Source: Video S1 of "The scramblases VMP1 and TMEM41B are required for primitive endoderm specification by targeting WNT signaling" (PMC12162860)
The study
The authors use CRISPR/Cas9 to mutate Vmp1, Tmem41b or both (Double KO) in mouse embryonic stem cells (ESCs), and test self-renewal, autophagosomes, lipid droplets and the ability to differentiate into embryonic and extra-embryonic lineages. One test is embryoid bodies (EBs): ESCs aggregated without 2i and LIF, which can form ectoderm, mesoderm and endoderm.

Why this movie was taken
It belongs to the test of mesodermal differentiation, in which EBs were plated and examined for cardiomyocytes. This is the wild-type (unmutated) control; Video S2 is the Double KO counterpart. It is a single panel of transmitted-light microscopy. No fluorescent marker is described, so the orange-red colour is probably from illumination or camera settings, not a reporter. Days after plating, frame interval, total duration and scale are not given in the text available, and no clock or scale bar is visible in the frames.

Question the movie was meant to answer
Is there visible evidence of cardiomyocyte differentiation in plated wild-type EBs, and if so, where in the field?

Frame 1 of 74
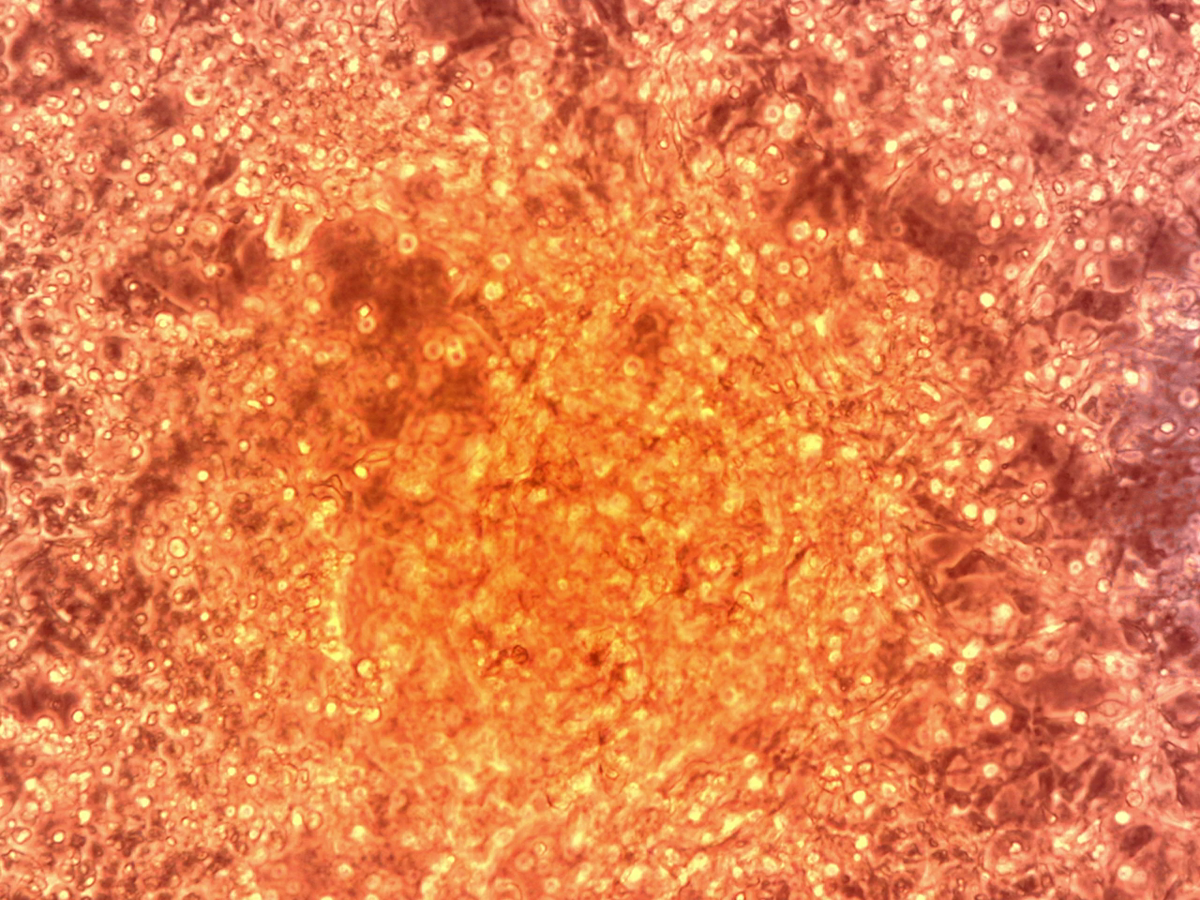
A wild-type embryoid body has attached and spread into a crowded, mixed culture. Without 2i and LIF, embryonic stem cells leave self-renewal, and some of their descendants pass through mesoderm to become cardiomyocytes. In other embryoid body cultures, these cells assemble sarcomeres and join through gap junctions. Pacemaker-like cells depolarise spontaneously, calcium enters and triggers further release from the sarcoplasmic reticulum, and actin and myosin shorten the coupled patch as one. Rhythmic, local contraction is therefore a functional sign of cardiac differentiation, and the movie tests whether unmutated cells reach it, as the baseline for the Double KO.

Here the tissue appears thick and multilayered in the middle of the outgrowth, where cell borders blur and overlap. Slender, aligned cells run along parts of its flank, and broader, flatter cells spread farther out, so the outgrowth probably holds several cell types. Many round, refractile bodies lie over it, likely loosely attached or dying cells, with some debris or vesicles. The darker patches are probably denser cell clumps. None of these shapes identifies cardiomyocytes, and a single frame cannot show beating. The test is whether a coherent patch repeatedly shortens and relaxes, pulling its neighbours, while other areas stay still.

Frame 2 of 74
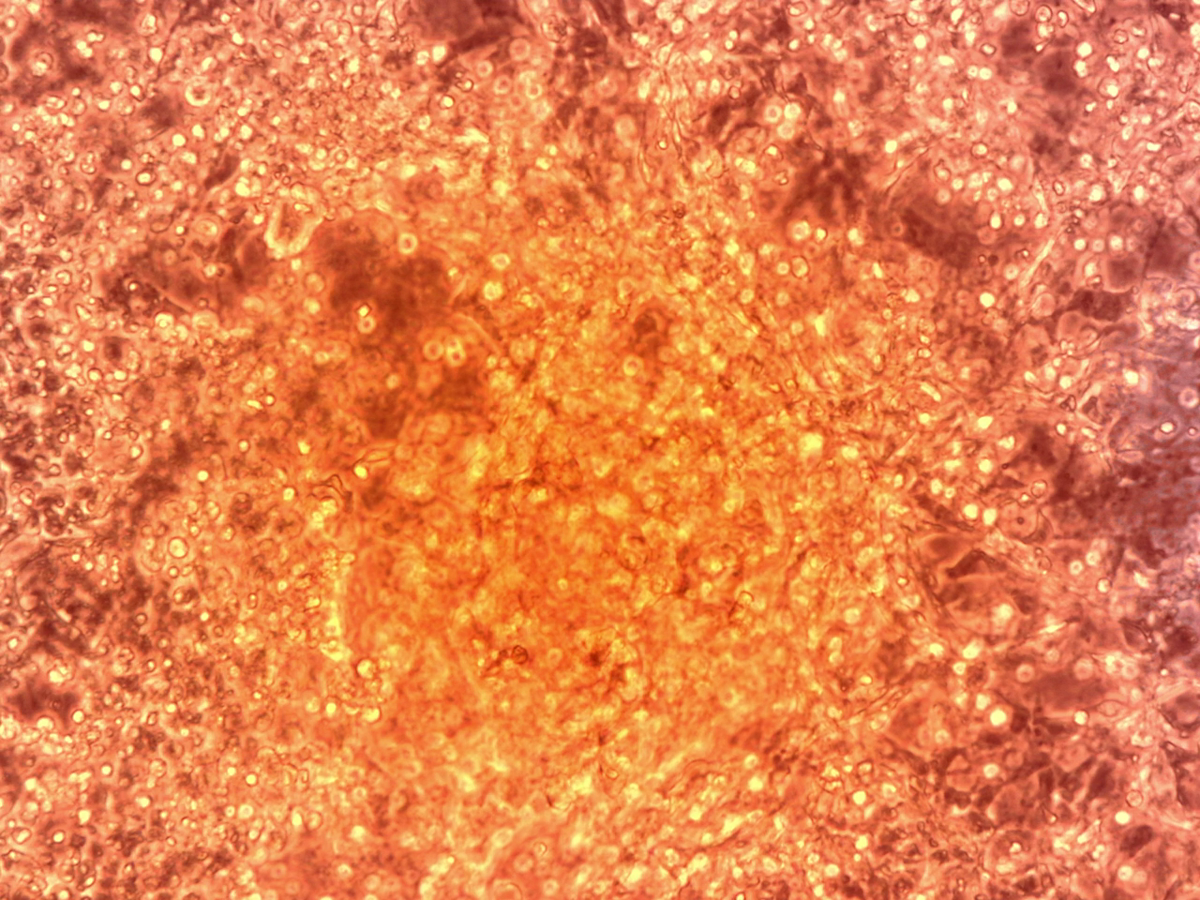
Part of the outgrowth is already moving as the movie opens, so the tissue is not at rest. The bright round cells along the flank, and the band of tissue on the far side of the thick centre from the compact dark body, slide slightly outward. The upper central tissue around that dark body does not follow: it creeps a trace closer to the centre. The middle of the thick centre and the rounded cells by the denser clump barely change, which argues against drift of the dish.

A movement confined to an arc of tissue, with one end letting go while the other still tightens, would fit the last part of a contraction that does not end everywhere at once. If cardiomyocytes lie in the arc, calcium is probably already falling in the flank and far band, while myosin still holds tension nearer the dark body. Two frames cannot show that the arc had shortened before, so this remains a guess. If it is right, the rest of the arc should also move outward and then stop.

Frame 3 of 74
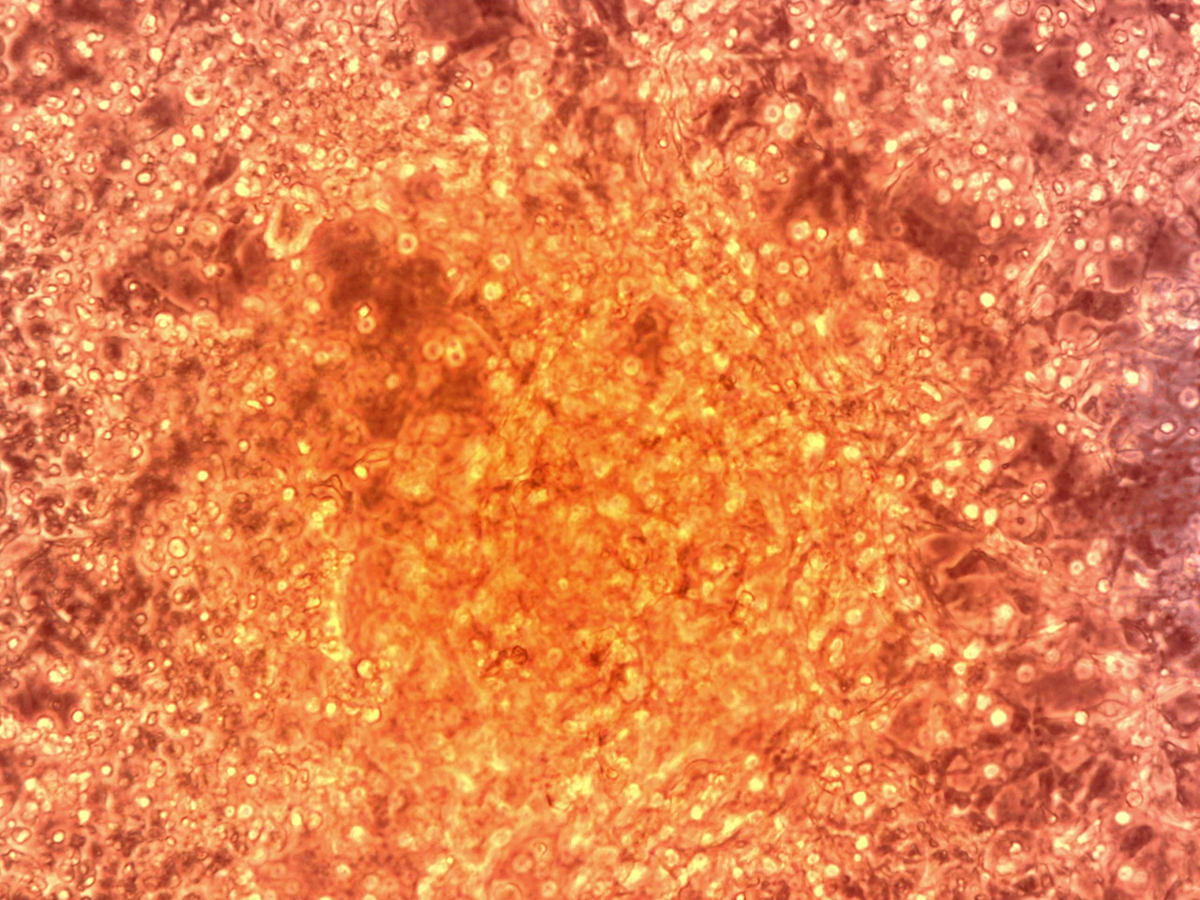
The whole arc of tissue around the thick centre now moves outward together, which is what a relaxing muscle patch would do. The bright round cells on the flank make a clear step away from the centre, the far band follows, and the upper central tissue reverses its slight inward creep and moves out too. There the compact dark body looks better defined and its tail extends farther, so the multilayer is probably also flattening or tilting back through focus. The paired round cells by the dense clump and the middle of the thick centre hardly move, so a shift of the dish is unlikely.

The outward direction favours release of tension over the start of a contraction, in which these cells should be drawn inward. If the arc contains cardiomyocytes, calcium is probably being pumped back into the sarcoplasmic reticulum and out of the cell, cross-bridges detach, and stretched neighbours and matrix pull the tissue back. One outward movement could still be a passive recoil from some disturbance, so beating is not yet shown; that would need a fresh inward pull of the same tissue.

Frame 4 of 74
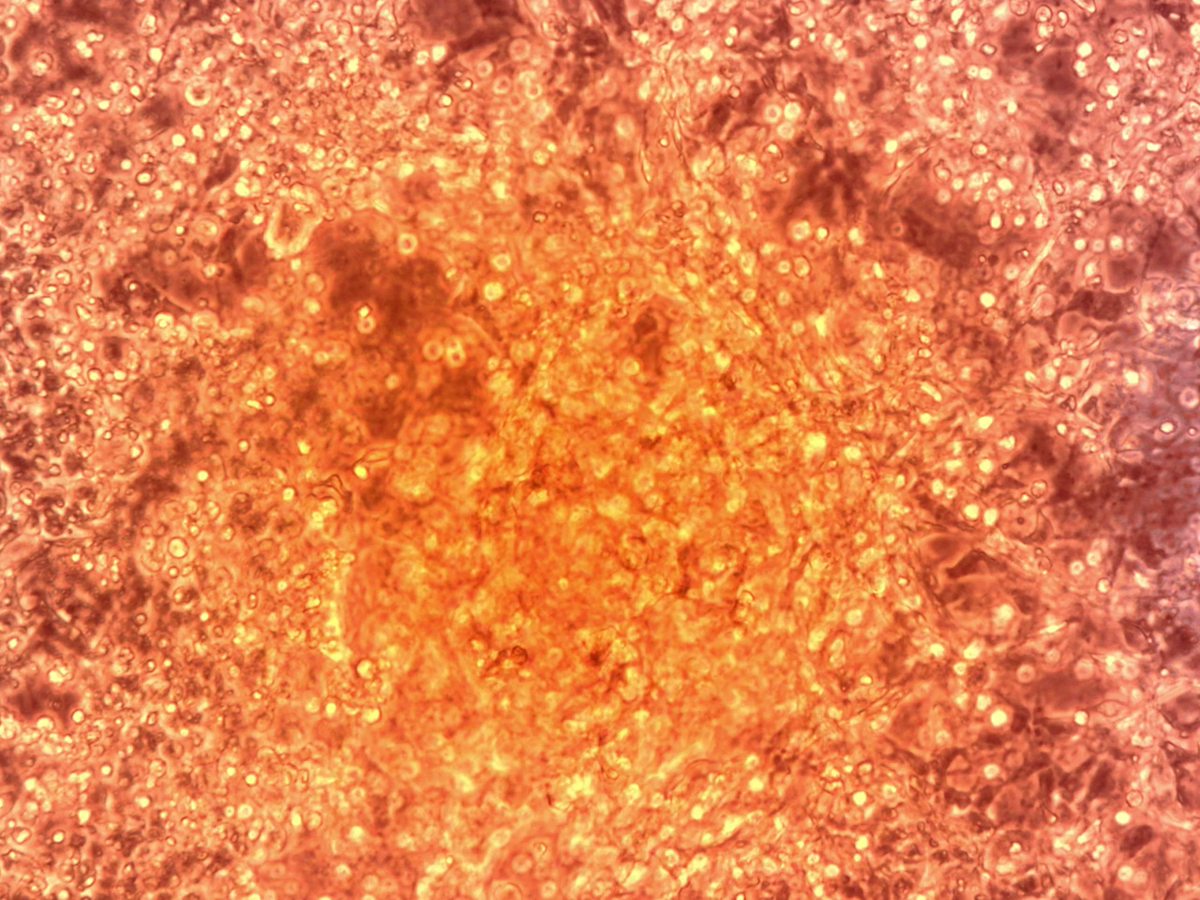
The arc keeps relaxing, but each step is now smaller. The bright round cells on the flank move outward about half as far as in the last interval, and the far band and upper central tissue slow in the same way. The compact dark body shows a rounded head with a tapering tail, the ring-shaped cell beside it fades, and outlines at the tissue's upper edge sharpen. The paired round cells by the dense clump stay almost in place, which argues against stage drift.

A movement that starts quickly and slows toward a stop is how elastic tissue returns to its resting length once the pull on it ends, with non-beating cells and matrix adding some drag. If cardiomyocytes made that pull, most cross-bridges have probably let go by now. Slow settling of thick tissue is a poor alternative, because the cells move sideways as well as changing focus. Only a new inward pull of the same arc would establish beating.

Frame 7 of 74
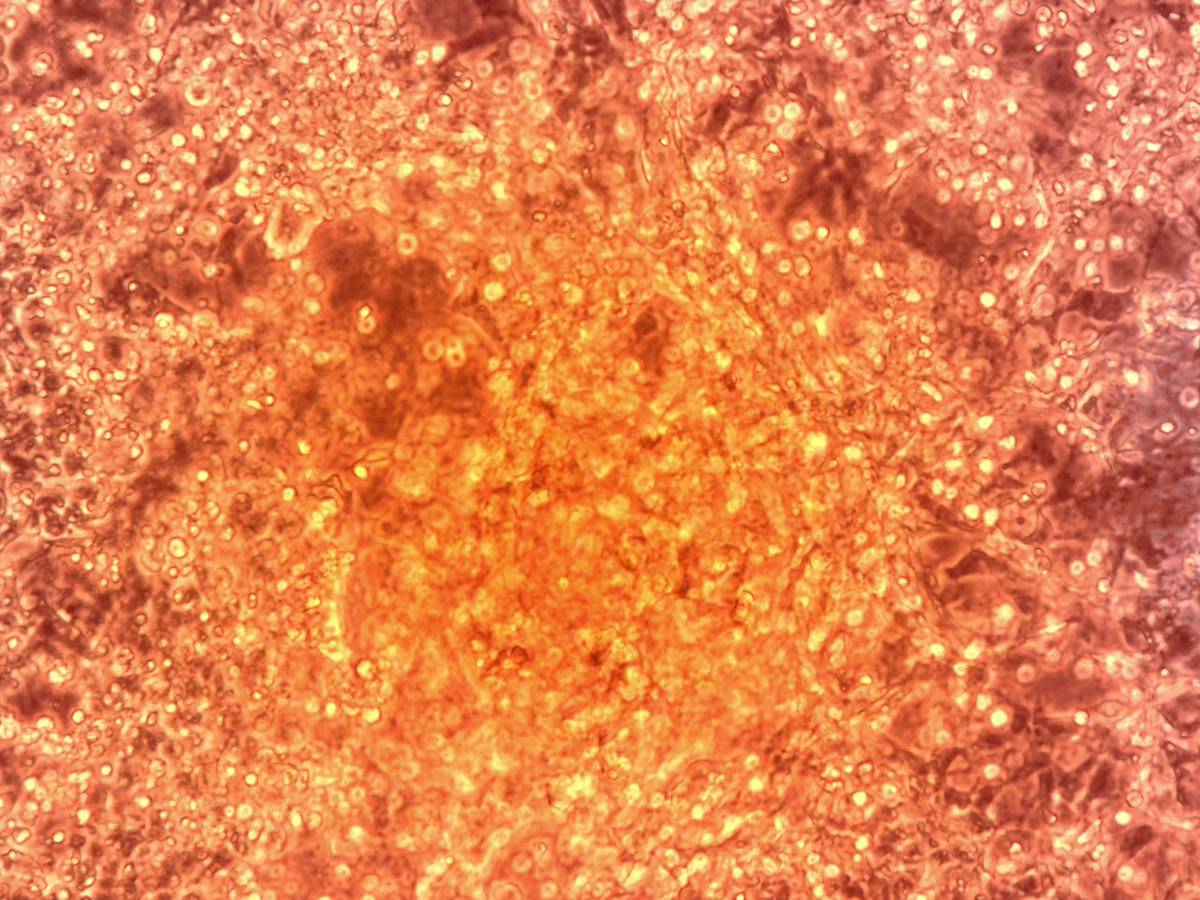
The arc finishes relaxing and comes to rest. The bright round cells on the flank and the upper central tissue creep outward by only a last trace, the ring-shaped cell beside the compact dark body disappears from focus, and the dark body keeps its head and tapering tail. No patch shortens.

The movement since the opening frames therefore ran down to a stop, as expected when tension is released and neighbours and matrix restore length. If these are cardiomyocytes, calcium is probably low again and myosin largely disengaged from actin. The frame interval is unknown, so the speed of this release cannot be stated. One relaxation without a visible contraction before it does not yet prove a beat, and neither rhythm nor a cardiac identity is established.

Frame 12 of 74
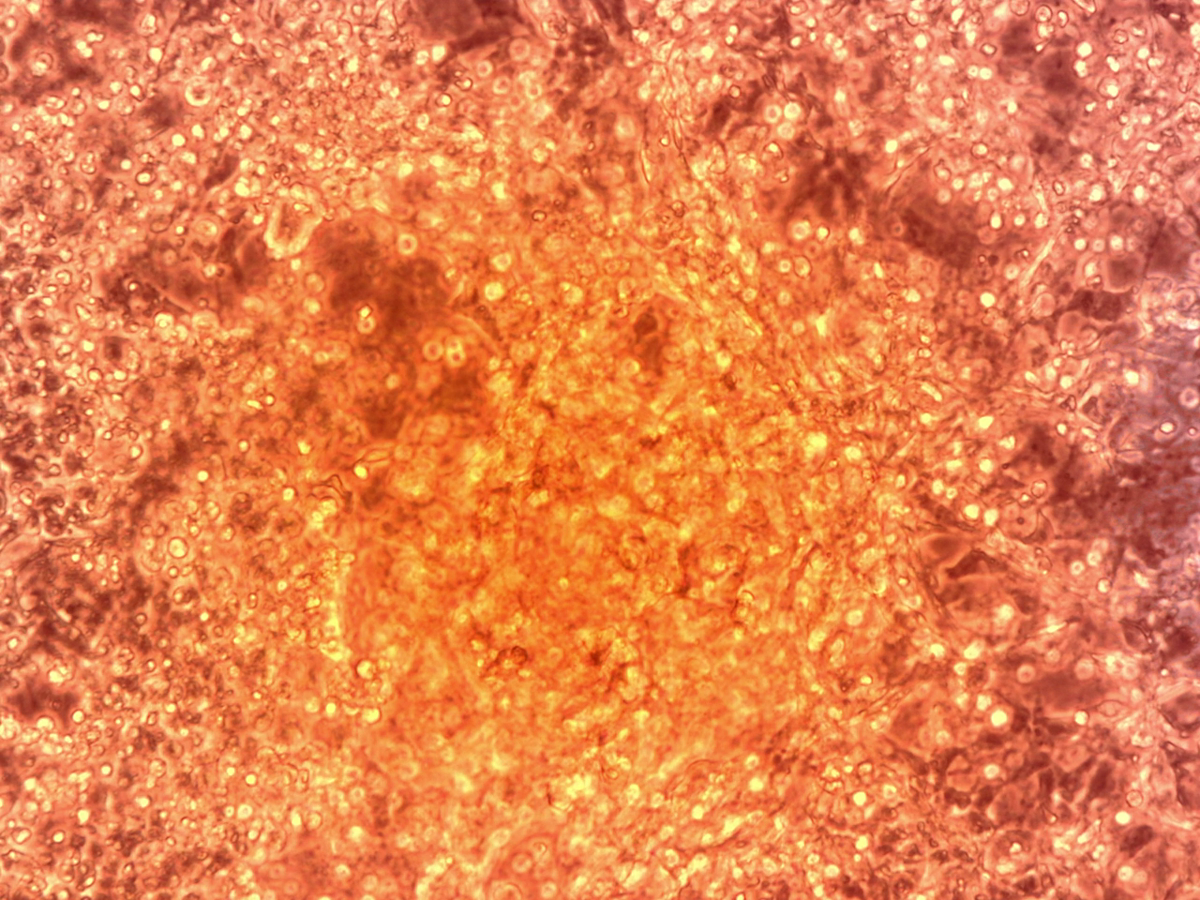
The outgrowth is mechanically quiet: no patch shortens or recoils. The compact dark body in the upper central tissue keeps its head-and-tail shape, and the paired round cells by the dense clump hold their spacing. Toward the flank, the slender cells and the broad, flat cells beyond them also stay in place. Only faint shading near the outer edge varies, without any cell being displaced, so it is probably illumination or compression.

The tissue has now held the state it reached after the opening relaxation. In other cardiac cultures, rest between beats is a period of low calcium in which ion channels recover and pacemaker-like cells slowly depolarise. A tissue that had simply recoiled once and would never move again would look the same, so cardiomyocytes are neither shown nor excluded. The test is whether the same arc is pulled inward again.

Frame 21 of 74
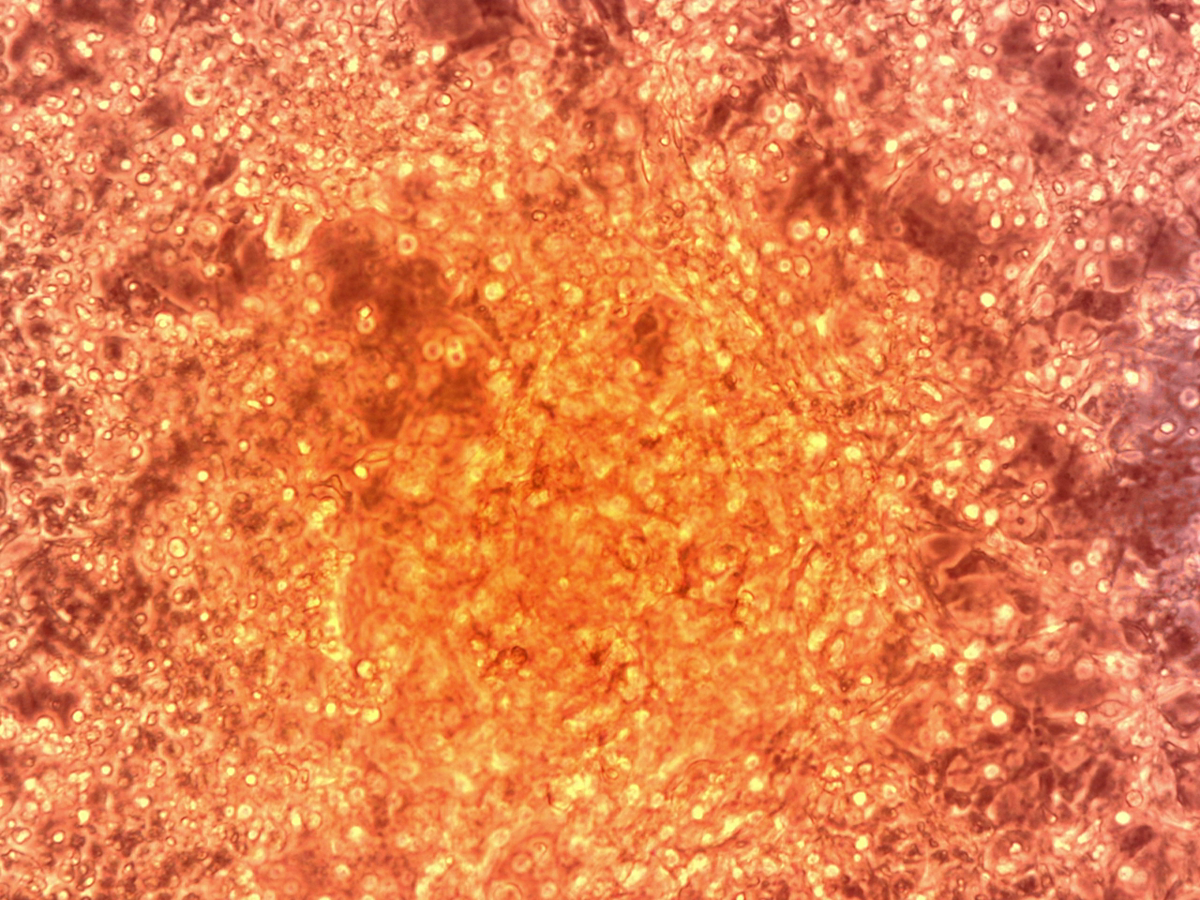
The outgrowth stays still throughout this interval: no patch shortens, and no cells are pulled and released. The compact dark body in the upper central tissue keeps its head-and-tail shape, while the flat cells and the rounded cells beyond the flank hold their spacing. The only differences are faint shading toward the outer edge, which moves no cell.

This long, stable state fits rest after the relaxation seen in the opening frames. In other embryoid body cultures, shortening is often brief and rest between beats longer, while calcium stays low and pacemaker-like cells slowly depolarise toward the next threshold. A single disturbance that had died away would look the same. If the tissue is beating, the flank cells should be drawn inward again and the upper central tissue should briefly return to its frame 1 appearance; until then, beating is not shown.

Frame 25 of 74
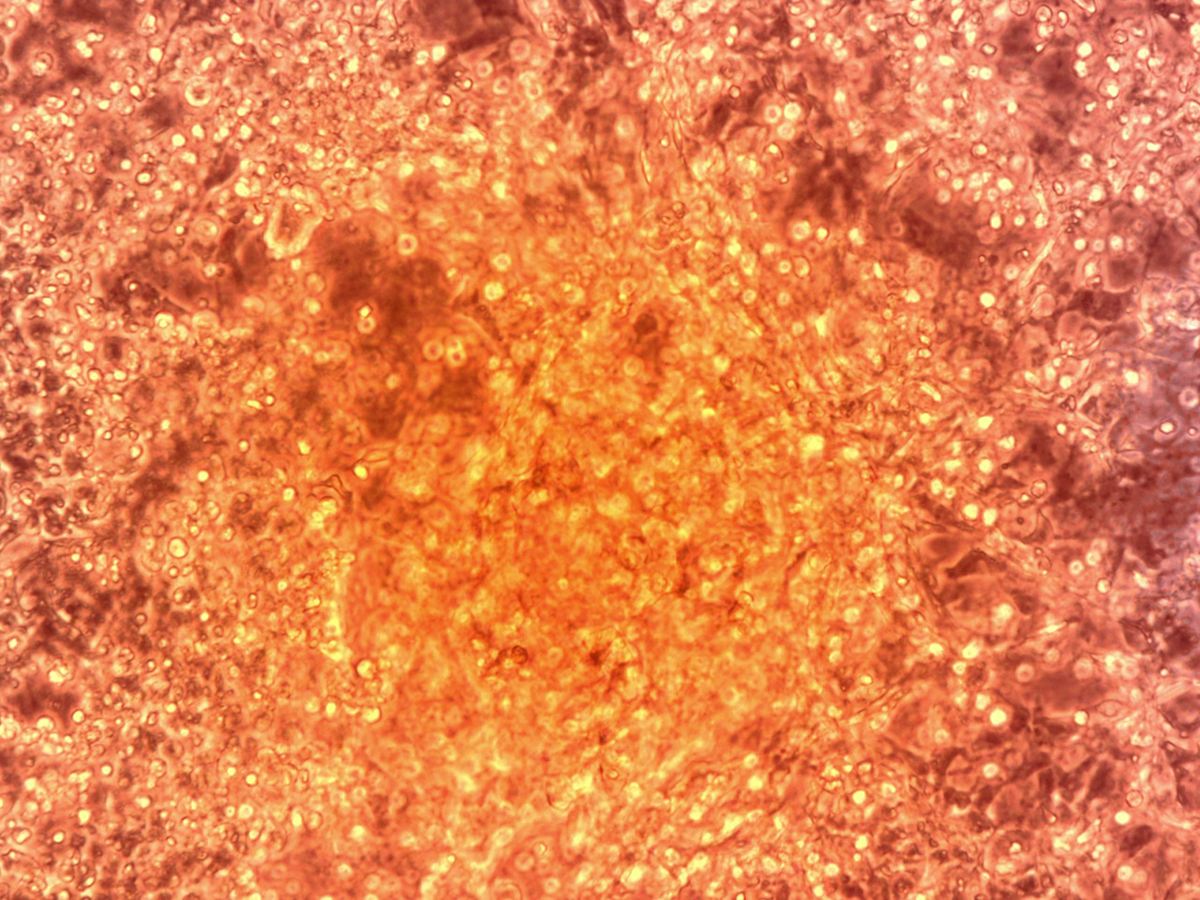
An arc of tissue around the thick centre contracts abruptly after a long quiet period, as expected if coupled cardiomyocytes fire and shorten together. A first trace of movement appears in the far band at frame 24. By frame 25 that band and the flank have been pulled well inward, while the upper central tissue has only begun to follow. There the compact dark body loses some of its tail, the ring-shaped cell beside it comes into focus and outlines at the upper edge blur. The paired round cells by the dense clump and the broad, flat cells beyond the flank barely move, and the middle of the thick centre stays almost still, which argues against stage drift.

Probably a calcium rise has engaged actin and myosin. The far band and flank lead the upper tissue by less than one frame; excitation may spread along the arc, although row-by-row camera readout could produce part of this delay. The tissue moves back toward its frame 1 appearance, so the opening frames were probably the end of an earlier contraction. Relaxation from this state would make this a beat; cardiac identity remains inferred from movement.

